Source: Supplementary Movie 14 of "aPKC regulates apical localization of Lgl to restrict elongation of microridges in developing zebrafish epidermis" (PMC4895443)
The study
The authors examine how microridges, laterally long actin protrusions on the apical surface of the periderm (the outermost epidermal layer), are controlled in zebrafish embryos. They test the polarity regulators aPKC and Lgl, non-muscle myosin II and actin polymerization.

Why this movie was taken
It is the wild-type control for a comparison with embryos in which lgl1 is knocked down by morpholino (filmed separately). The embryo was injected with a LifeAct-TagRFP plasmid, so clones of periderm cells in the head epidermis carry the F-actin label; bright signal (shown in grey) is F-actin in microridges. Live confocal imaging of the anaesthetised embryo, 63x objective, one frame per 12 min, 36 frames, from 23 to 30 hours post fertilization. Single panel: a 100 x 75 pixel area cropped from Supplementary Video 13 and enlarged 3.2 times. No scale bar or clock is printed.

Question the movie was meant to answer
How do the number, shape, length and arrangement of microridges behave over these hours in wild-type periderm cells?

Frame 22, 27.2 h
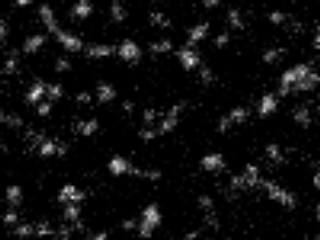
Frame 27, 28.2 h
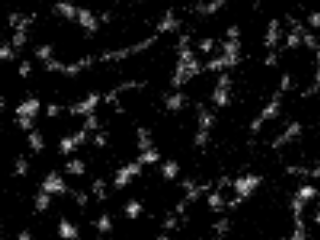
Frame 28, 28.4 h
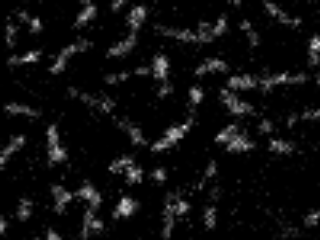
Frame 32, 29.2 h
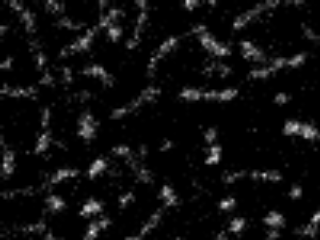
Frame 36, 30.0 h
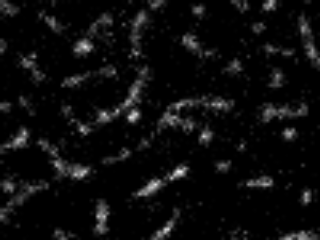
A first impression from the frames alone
Protrusions change from almost untraceable to followable after about 29.2 h, and not only in the hooked ridge. Seen: besides the hooked ridge (29.4-30.0 h), a straight ridge right of centre keeps its place and direction from 29.2 to 29.4 h, with a fainter likely successor at 29.6 h. A slanted rod above it has likely successors at 29.4, 29.6 and possibly 29.8 h. Before division few structures survived one interval. Inference: the whole apical surface becomes less mobile or turns over its actin more slowly as cytokinesis ends, even where ridges stay short. Persistence and length may therefore be controlled separately.

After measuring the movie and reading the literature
Skin protrusions steady late, with or without division
In zebrafish embryo skin the tiny actin pegs and ridges become slightly easier to follow between frames late in the movie, but the one neighbouring cell that was not dividing at that time changes at least as much, so the end of cell division is not shown to be the cause.

The test this claim needs, persistence aligned to furrow closure across many cells, could not be run: these movies hold one full division and the tail of another. What follows rests on few cells.

The first reader saw that protrusions in a newly divided periderm cell become followable after about 29.2 h, and proposed that the apical surface settles as cytokinesis ends. The named ridges are there, and local match between successive frames rises in the crop, from 0.055 above null in frames 3-23 to 0.110 in frames 32-36. The contrast is overstated: part of the pattern survives most earlier intervals and a few early pairs match as well as late ones. In-place correlation is lost only at frames 25-28, around mitotic clearing and furrowing. The peg-rich lower right shows no detectable gain.

The parent field, Movie 13, contains a neighbour that does not divide while the other cell does. It rises from 0.022 to 0.082, against 0.025 to 0.058 for the upper daughter. That meets the reader's own refutation condition, in 1 of 1 neighbour. In Movie 3, wild type at 27-30 hpf, 3 of 3 other cells rise, though one touches the midbody and may be a sister cell. Movie 3 also shows the score detecting ridges that plainly persist.

Daughters give a mixed picture. The upper daughter of Movie 13 rises. Its sister changes sign with patch size. The Movie 3 daughter stays at or below 0.07 but creeps from about 0.03 to 0.05, so it does not exclude a weak late rise after division.

The best reading, at about even odds, is stage-related steadying, with the mitotic loss making it look abrupt. That loss and rebuilding is in PMC4309568, and greater stability of older, longer, keratin-containing ridges is in PMC7535935. The source paper reports elongation from 27 hpf but, in the passages and figures I saw, not persistence or this division.

Whether persistence and length are separate is open. The neighbour steadies while its pegs stay short. In short-peg lgl1 morphants 2 of 3 cells rise, but both patches are contaminated, and the clean one is flat. The neighbour may have left mitosis near 23 h. Patches were hand-placed, frame pairs are serially dependent, and some patches contain the printed box; outside the box the upper daughter's gain is the same. Slower actin turnover is untested: 12-min sampling cannot tell it from slower movement.

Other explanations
1. Division-linked settling of the whole apical surface (first reader), about 15%. For: the Movie 13 upper daughter rises about 1 h after the furrow, also outside the printed box and with long objects removed; the Movie 3 daughter rises weakly too (about 0.03 to 0.05), ending near the upper daughter's 0.058. Against: the neighbour rises at least as much without dividing at that time; the Movie 3 daughter is still at or below 0.04 for about 2 h after its bright midbody is seen; the lower daughter gives no consistent gain. Clear daughter rises: 1 of 3 measured.
2. Longer ridges are easier to follow, about 20% as main cause. For: the peg-rich lower right of the crop shows no gain; the Movie 3 cells that rise most are visibly elongating. Against: the neighbour rises while its object length stays near 3.4 px, and removing long objects leaves the rise there and in the upper daughter.
3. Less drift, about 5%. Against: junction shifts stay large late. Peg movement itself was not tracked.
4. Chance or patch choice, about 10%. For: few late pairs, early pairs as high, small effects, hand-placed patches. Against: same direction with three patch sizes in upper cell and neighbour.
The trough at frames 25-28 exaggerates the contrast to the eye.

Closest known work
PMC7535935 (opened, passages) is the nearest: over 5-min movies the microridge pattern changes faster at 24 than at 48 hpf; short early ridges are less stable than longer keratin-containing ones; plakin-keratin binding stabilises them. Same: persistence rises with stage. Left as new: a 12-min measure inside 27-30 hpf, with a rise in one wild-type cell that stays short.
PMC4309568 (opened, passages): microridges vanish before division, return as dots during furrowing, rebuild soon after cytokinesis; neighbours keep theirs. Same: the division sequence. Differs: persistence not compared before and after in the passages read.
PMC4895443 (source, opened): elongation by fusion from 27 hpf.
PMC10238495 and PMC6704121: abstract openings only, not opened. van Loon et al. 2020, cited in PMC7535935, was not returned by the searches.

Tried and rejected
Crop location by template matching failed; the box printed in Movie 13 was used. A regional run returned nothing and was rewritten; a junction-shift run crashed and was rerun. Movie 1's last frame matches Movie 13's first in the neighbour (r = 1.0), so it is the same cells earlier, not a repeat.
Results withdrawn on checking: I had said the Movie 3 daughter shows no rise (it goes from about 0.03 to 0.05) and that lgl1 cells hardly change (2 of 3 rise by about 0.03, as much as the upper daughter). Of those two lgl1 patches, one contains the printed box and the other an out-of-plane actin patch visible from about frame 28.
has/apkc mutant Movie 7: one cell, high from the start (about 0.13) with late values 0.19-0.22 and a dip to 0.00; not used as a test. Individual pegs were not tracked. No calls remain for a furrow-aligned test or for patches redrawn to avoid box and borders.

